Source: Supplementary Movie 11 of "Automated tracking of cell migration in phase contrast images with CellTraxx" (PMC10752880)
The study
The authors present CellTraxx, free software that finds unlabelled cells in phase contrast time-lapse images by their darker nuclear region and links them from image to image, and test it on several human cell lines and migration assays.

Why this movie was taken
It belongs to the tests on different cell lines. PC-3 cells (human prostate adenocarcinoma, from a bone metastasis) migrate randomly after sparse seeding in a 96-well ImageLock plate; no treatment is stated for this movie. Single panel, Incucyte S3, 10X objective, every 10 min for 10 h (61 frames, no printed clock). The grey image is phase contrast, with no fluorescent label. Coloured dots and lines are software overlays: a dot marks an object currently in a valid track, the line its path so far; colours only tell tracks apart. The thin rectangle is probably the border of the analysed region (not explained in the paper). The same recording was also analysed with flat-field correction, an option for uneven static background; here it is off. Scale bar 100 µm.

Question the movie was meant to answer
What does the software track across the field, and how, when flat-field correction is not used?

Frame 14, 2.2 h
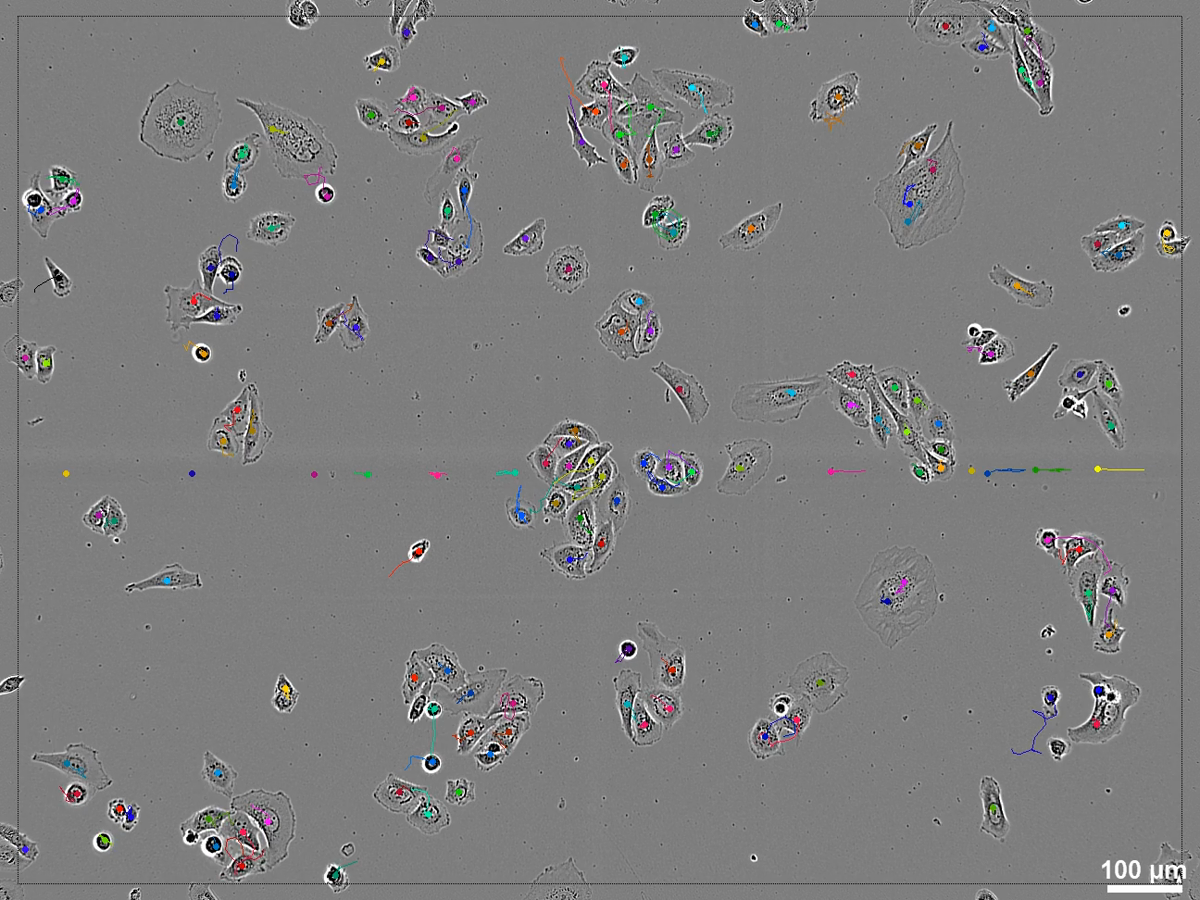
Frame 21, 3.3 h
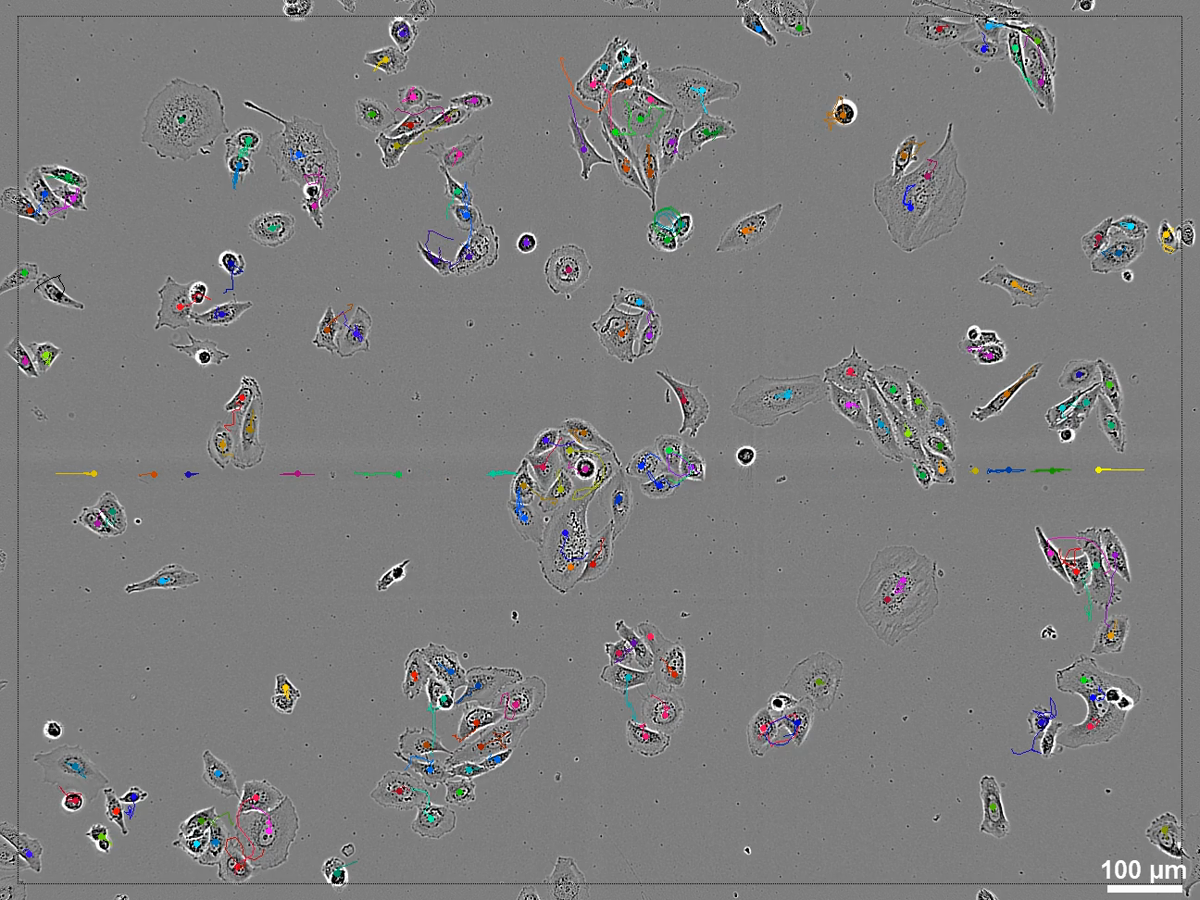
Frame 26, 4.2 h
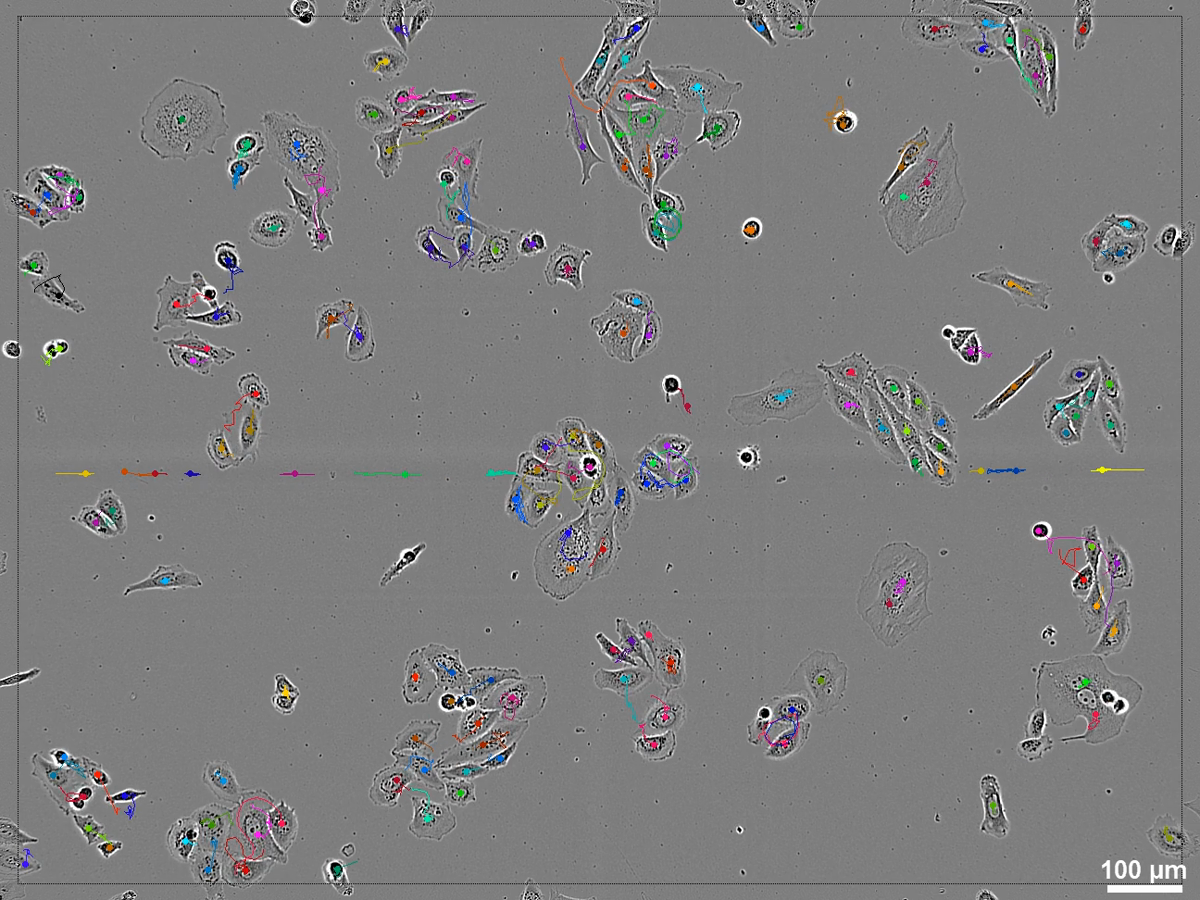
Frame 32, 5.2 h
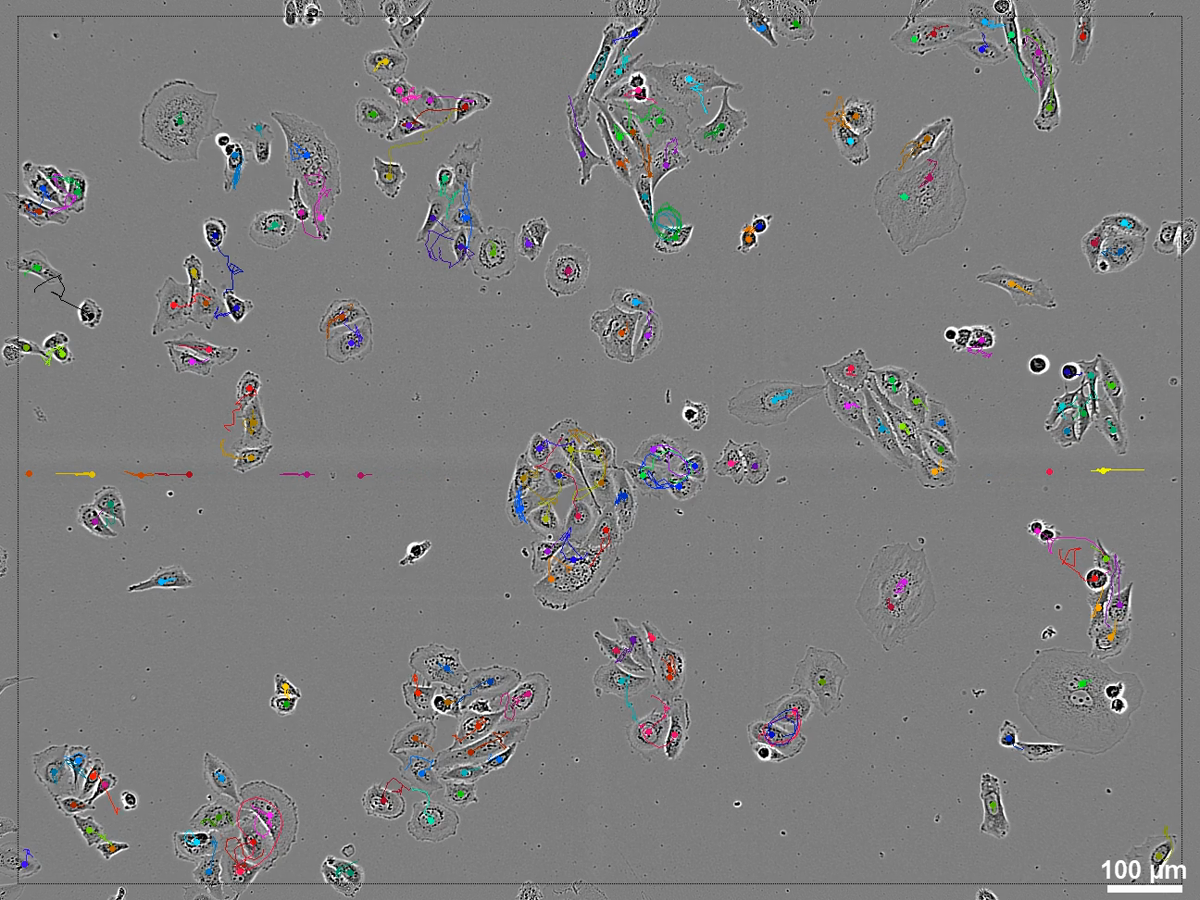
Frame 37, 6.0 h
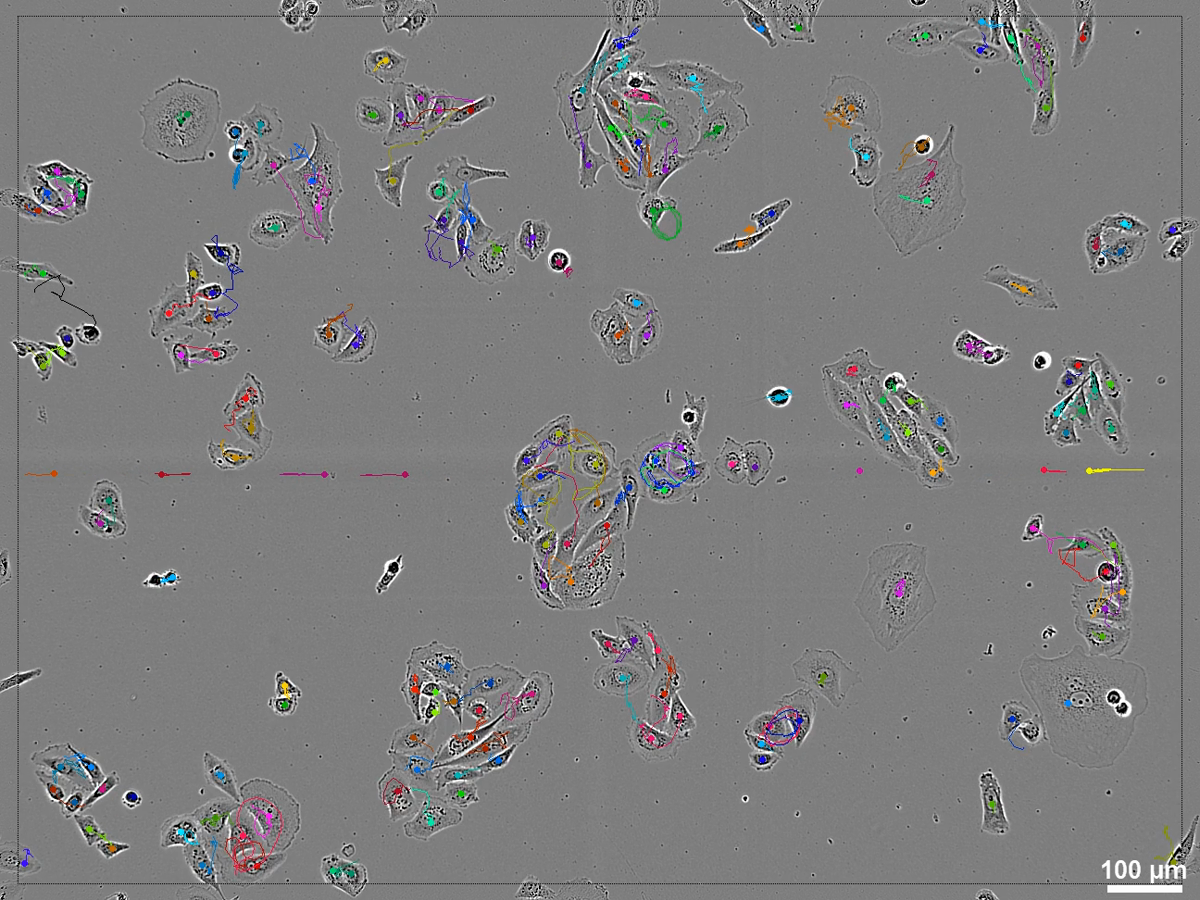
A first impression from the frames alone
Apparent three-way division followed by rejoining of two daughters into a large granular cell. Seen: the large ball shows about three lobes at 1.3 h and then spreading bodies. The border between two of these fades from about 2.5 h, and a large, strongly granular cell lies in this area to 10 h. Established: multipolar mitosis with failed cytokinesis can produce multinucleate cells. Inference: a giant cell may have formed during the recording, by furrow regression or sister fusion.

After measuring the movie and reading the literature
Three-way cell division, then two daughters become one
In one event, a very large rounded prostate cancer cell splits into three, and a little over an hour later two of the three daughters appear to merge into one large granular cell that stays single for the remaining seven hours, while the third stays separate.

This is one event in one recording. The tests that would settle it, membrane and DNA labels, cannot be run on phase contrast images; the multinucleate state and the cause are therefore untested.

Near the centre of the PC-3 field lies an isolated, very large round cell, about 39-40 um across with its halo. It stays a ball to 1.2 h. At 1.33 h it has three lobes, and by 1.7-2.3 h three spread cells meet at one point, each pair divided by a bright border. No neighbour touched the ball just before, so all three came from it.

Between 2.3 and 2.8 h the upper and lower cells come to share one outline and their granules mix, while a bright border to the third daughter remains. Border brightness agrees but is weak evidence. Between the two it falls from 70-80 to 22 at 2.5 h and then 42-47, the range of border-free granular cytoplasm (30-49), while both borders with the third daughter stay at 52-72 from 2.5 to 2.8 h. However, an ordinary pair of sisters that look distinct throughout also dips to 26 and 30, and from about 3.2 h all three pairs look alike. The merge therefore rests mainly on the shared outline, the mixed granules and the absence of any later split. The granular mass can be followed in every frame to 10 h, so the large granular cell is the merged body and not a newcomer.

The likeliest explanation is a tripolar division in which cytokinesis between two daughters was not completed and their connection reopened 60-80 min later. Fusion of separated sisters, or a hidden border between overlapping cells, cannot be excluded.

In Movie 15 another large granular cell gave at least three bodies, with no re-merging recognised; the largest ball in Movie 16 only blebbed. So 0 of 2 independent movies repeat the full sequence, and neither was screened exhaustively.

The parts of the source paper read do not report the event; its recording appears as a tracking and flat-field example. Elsewhere the sequence is known: after asbestos exposure, an RPE-1 cell divided into three that fused into two (PMC4891019); daughters of multipolar divisions "often" fuse in genome-doubled HCT116 cells (PMC13267767). What is left is a single PC-3 example with no treatment stated. As a practical point, one daughter's track ends and the other's jumps onto the merged cell.

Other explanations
1. Fusion of two fully separated sisters (about 0.2). For: both had spread and a notch lay between them at frames 14-15. Against: they kept contact at the node and merged early. Not distinguishable at 10 min without a membrane label.
2. Two cells overlapping or apposed with an invisible border (about 0.12). For: the border metric falls as low in an ordinary pair that stays distinct by eye. Against: one outline, intermixed granules, one compact granular mass with no split over seven hours.
3. Third lobe was a neighbour (under 0.03): the ball was isolated at frame 8.
4. Granular cell came from elsewhere (under 0.03): followed in every frame.
5. Overlay, drift or compression artefact (under 0.02): same in both renderings; background shifts 0.6 px or less.

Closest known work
Nearest: PMC4891019 (opened at passages), time-lapse of chrysotile-treated RPE-1 and LC-HK2 cells; Fig. 3F describes a multinucleated RPE-1 cell that divided into three which fused to give two daughters. Same sequence; left as new is only one example in PC-3 with no treatment stated.
PMC13267767 (opened at passages): HCT116 after cytochalasin-induced genome doubling; daughters of tripolar and tetrapolar segregation "often got fused with one another", giving multinuclear daughters. DNA-labelled; induced doubling.
PMC13325660 (opened at passages): spontaneous tripolar mitosis in MCF10A, with polyploid products attributed to cytokinesis failure. Untreated; different line.
PMC6721694 (opened at passages): heat-stressed MGC-803 and MCF-7, cytokinesis failure, fusion, multipolar divisions.
PMC2289843 (opened at passages): multipolar chromosome segregation; the passages read do not describe re-merging.
PMC2996656 (Gisselsson 2010): not openable; known from its citation in PMC13267767.
PMC4633180 (abstract opening only): PC-3 variants enriched for multinucleate giant cells.

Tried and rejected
Best-path border metric: granules saturate it; U-L was above its null at frame 18. Straight-line metric: robust to centre placement but not specific, since an ordinary pair dips to 26-30. Granular-area constancy: withdrawn, capped by the search disc. Counting nuclei: failed. Round-cell detector: only 4, 5 and 10 objects in Movies 11, 15 and 16, and it missed the large dividing ball of Movie 15, so no rates and no firm size ranking of the mother. Movie 16 ball as a repeat: rejected, it blebs.

